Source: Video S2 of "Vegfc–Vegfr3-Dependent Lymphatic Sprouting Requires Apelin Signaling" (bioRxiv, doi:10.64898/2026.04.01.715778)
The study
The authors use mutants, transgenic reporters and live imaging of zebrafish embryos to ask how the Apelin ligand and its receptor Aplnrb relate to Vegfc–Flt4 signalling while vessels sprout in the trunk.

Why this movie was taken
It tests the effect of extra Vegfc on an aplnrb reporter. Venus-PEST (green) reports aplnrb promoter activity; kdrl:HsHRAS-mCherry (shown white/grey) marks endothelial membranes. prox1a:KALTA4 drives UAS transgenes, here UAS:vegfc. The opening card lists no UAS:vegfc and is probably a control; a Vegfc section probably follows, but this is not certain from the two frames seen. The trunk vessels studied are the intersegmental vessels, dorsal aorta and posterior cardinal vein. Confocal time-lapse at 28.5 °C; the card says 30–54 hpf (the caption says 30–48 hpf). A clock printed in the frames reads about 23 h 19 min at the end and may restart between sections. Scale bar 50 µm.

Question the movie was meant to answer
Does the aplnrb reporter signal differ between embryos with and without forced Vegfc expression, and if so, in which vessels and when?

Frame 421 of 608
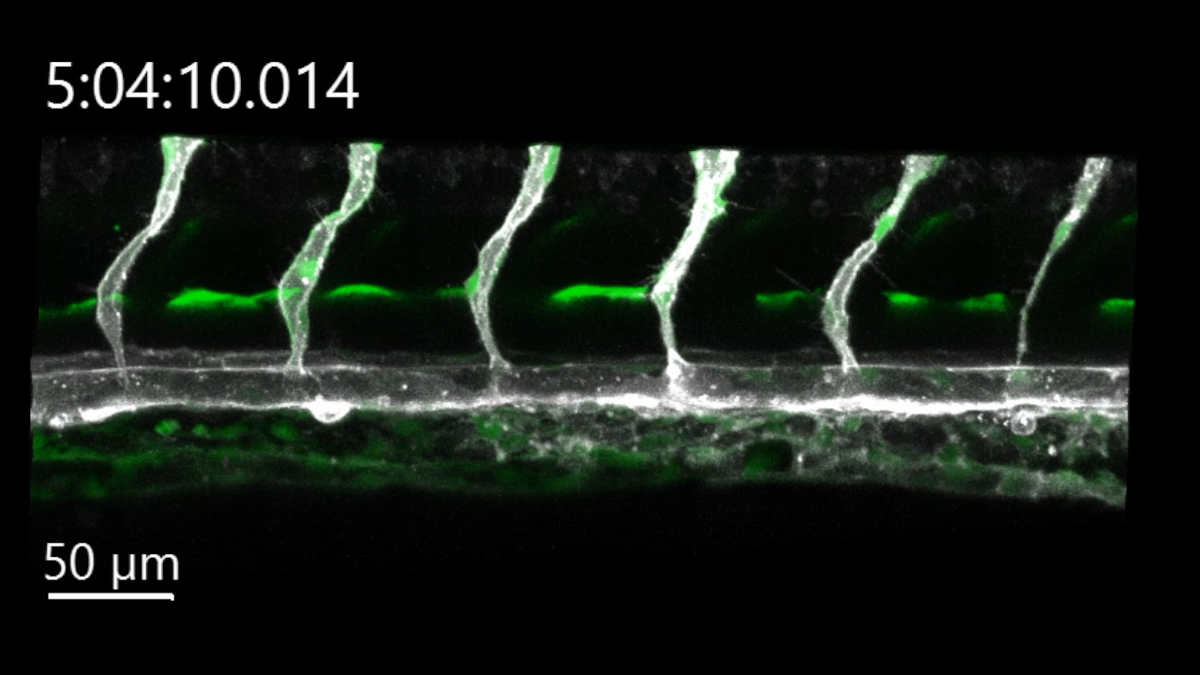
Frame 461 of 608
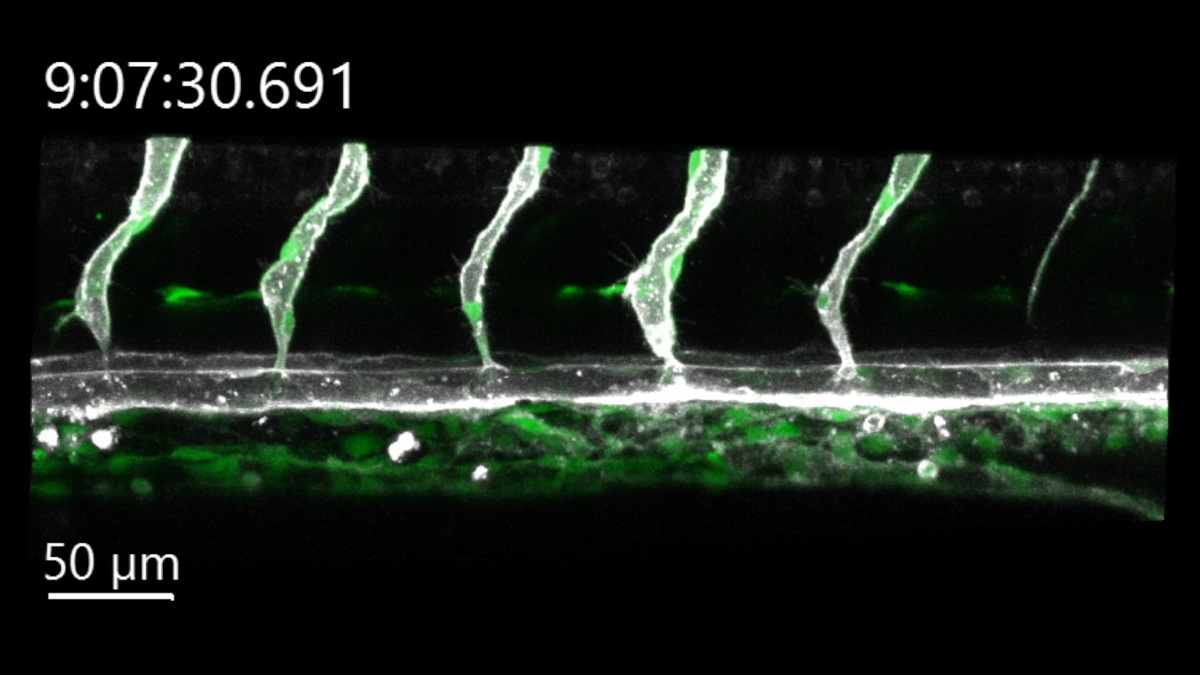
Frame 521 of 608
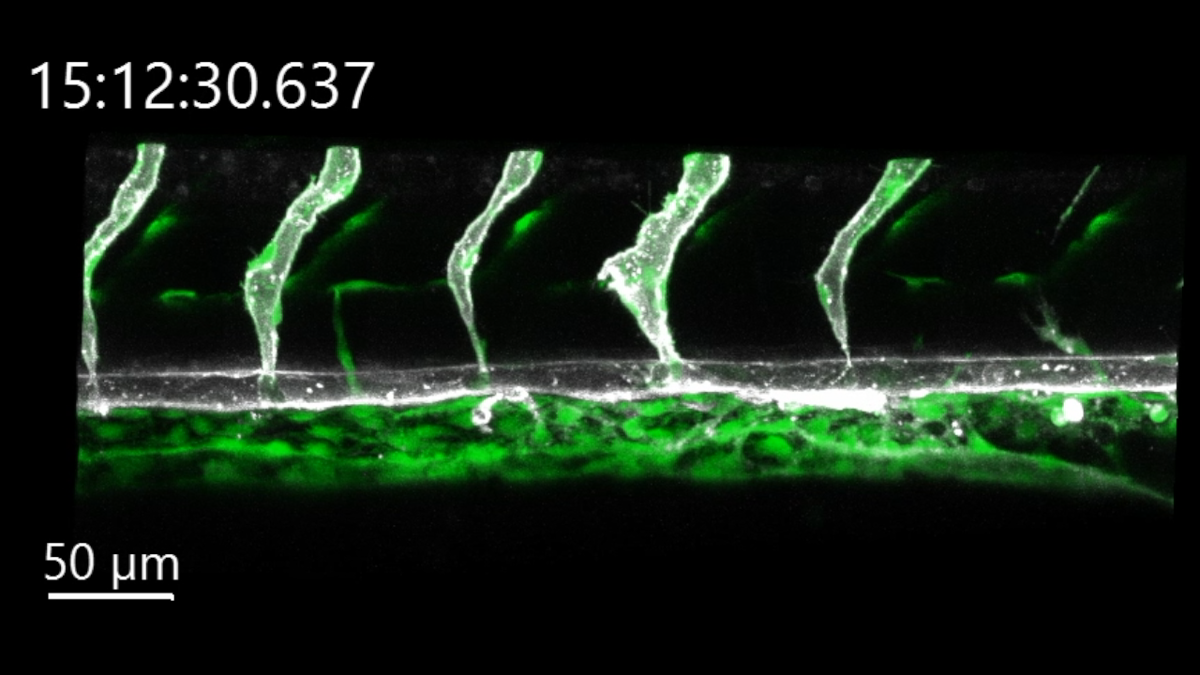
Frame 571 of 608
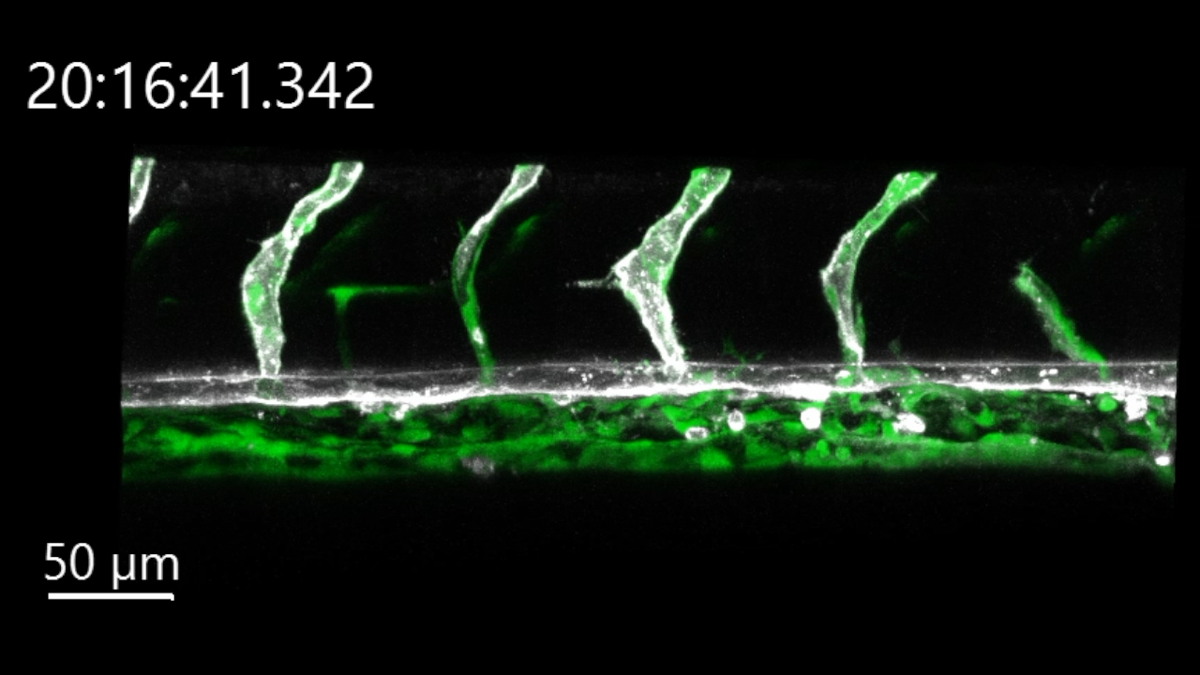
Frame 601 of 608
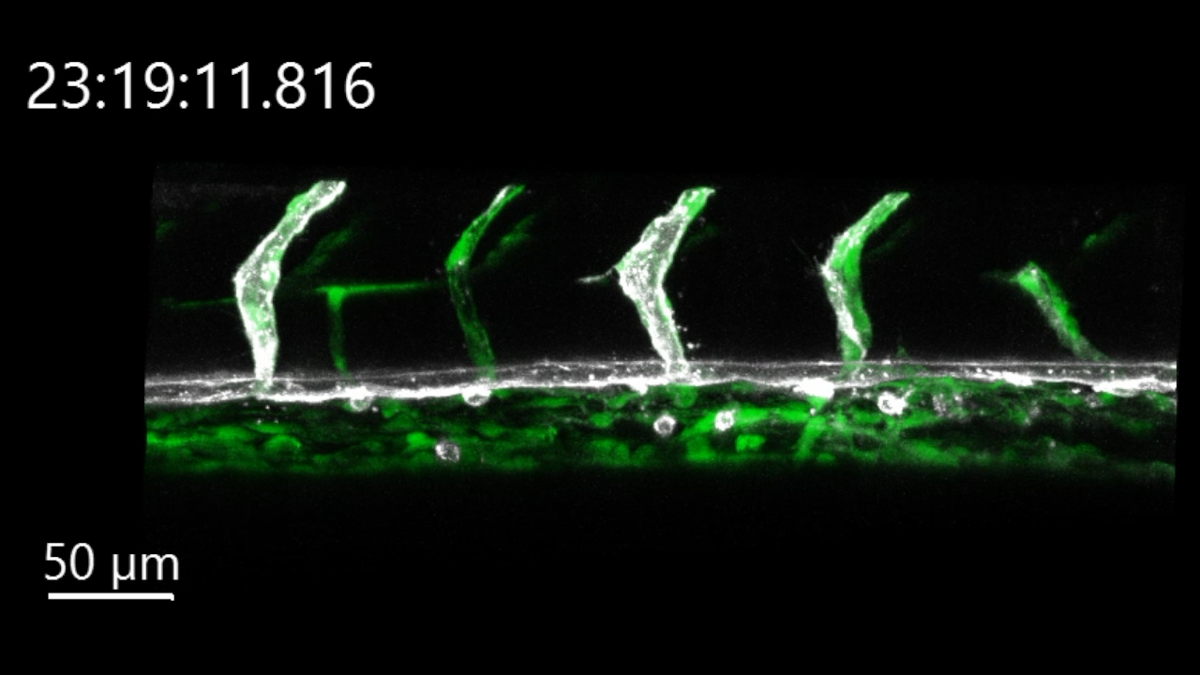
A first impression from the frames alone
Rapid mCherry loss in one vessel and side-by-side halves in its neighbour suggest cell replacement. Seen: the third vessel's mCherry falls to remnants within about 6 h while Venus fills the stalk. The fifth is split lengthwise by 23 h, with an mCherry-bright strand on one side and a Venus sheet on the other. Established: membrane mCherry is generally long-lived, so promoter shutdown alone should clear it slowly. Inference: Venus-positive cells slide along the wall and displace arterial cells, probably dorsally out of view. The lengthwise split looks like an intermediate stage and is hard to explain by uniform identity switching.

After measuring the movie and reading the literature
Vein cells probably push out artery cells, as known
In one zebrafish embryo with extra Vegfc, cells arriving from below lie beside the old artery cells in two of four small trunk vessels, and in one of the four the artery-labelled lining clears from the bottom upwards in about six hours, which fits a cell replacement already described in normal embryos.

Replacement itself is not proven here. Nuclear tracking or photoconversion cannot be done on these files, the dorsal vessel is out of frame, and the dorsal build-up of mCherry that displaced cells might give was looked for and not found. What follows is one embryo with four fully measurable intersegmental vessels.

In the third vessel a Venus-positive process appears beside the thin arterial stalk at t13-14 and fills it by t17. A thin mCherry strand remains beside it, becomes a detached bright blob at t20 and nearly vanishes by t22. Mask mCherry falls 85% from t12 to t23. The other three fall 26-36% and the aorta 33%, so the strong loss is one of four vessels. The loss has a direction: its lower edge climbs from 18 to 68 µm between t16 and t23, about 6-7 µm per hour depending on threshold, and also when thresholds are scaled to the aorta. None of the other three shows a sustained edge.

Two results limit this. The upper part of the third vessel was already dimming before the edge arrived. The edge detector also fires in control vessels, although there the edge falls back instead of rising. Some narrowing, regression or in-place loss of reporter may therefore add to displacement.

In the fifth vessel a separate Venus cell appears behind the stalk at t18 and widens into a sheet. At 30 µm height the two labels exclude each other from t19 to t23, but not consistently at 15 µm. Its mCherry total does not fall relative to the fourth vessel. The split is real; that it is an early replacement stage is inferred from its likeness to the third vessel at t17-19. A sprout pressed against a surviving artery remains possible.

One right-edge sprout is Venus-positive and mCherry-poor before reaching any artery, so the label state can arrive with the cells.

Control vessels show no such rise by 24 h, and Movie S1 ends at 46 hpf. With one embryo per condition nothing can be said about Vegfc.

The paper uses the movie for the vein, and its ISV plot averages four vessels to 48 hpf. Fig. S6 shows Venus-rich, mCherry-poor vessels in both genotypes at 82 hpf.

The biology is in print. Weijts et al. showed by two-colour imaging and lineage tracing that venous cells displace arterial cells in intersegmental veins. Geudens et al. described three-way connections, root regression and upward cell movement. Only the reporter contrast is left as new.

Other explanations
1. In-place identity change or kdrl shutdown in the original cells, about 10% as sole cause in ISV3. For: upper ISV3 red falls before the edge arrives, and Venus rises in cells already there. Against: a separate arriving process, two-label boundary, rising edge and detached strand.
2. Narrowing, regression or death of the arterial stalk, with venous cells filling in, about 15% as main cause and likely as a contributor. For: thin stalks before contact (t12-15), detached blob at t20, early dimming. Against: an edge rising well above the thin base.
3. ISV5 only: a venous or lymphatic sprout lying against a surviving artery, about 40%. For: no specific mCherry loss, inconsistent separation at 15 µm, separate outline at t18-20. Against: continuous with the vessel by t22-23 and similar to ISV3 at t17-19.
4. Bleaching, focus or display scaling, under 3% for ISV3: the edge survives aorta-normalised thresholds and is absent in its neighbours.

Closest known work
Nearest: PMC6294260, Weijts 2018 (opened, passages). Arterial ECs in venous ISVs are displaced by venous ECs migrating up from the PCV without trans-differentiation; original ISV cells are traced to the DLAV. Same process; differs in reporters, no Vegfc, and direct proof.

PMC6737902, Geudens 2019 (opened, passages): three-way connections, aortic root regression, upward EC speeds. Same early steps; no aplnrb reporter.

PMC8205915, Grb2b (opened, passages): lympho-venous sprouts; the passages read do not describe wall replacement.

PMC4895482 and PMC12936074: search results only, not opened.

Left as new: only the aplnrb/kdrl label contrast of the incoming cells, in one embryo.

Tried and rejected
Display change as the cause: rejected for ISV3 by aorta-normalised thresholds. Purely uniform fading: rejected, because an edge rises, but some dimming ahead of the edge is real. ISV5 as a case of mCherry loss: rejected, its total tracks ISV4. Dorsal accumulation of displaced mCherry: looked for, not found. The edge detector alone is not specific, since it fires in control vessels; only the sustained rise is used. Tracking one Venus patch: it jumps between positions, not used. Movie S1 nuclei: ends at 46 hpf, viewed but not tracked.

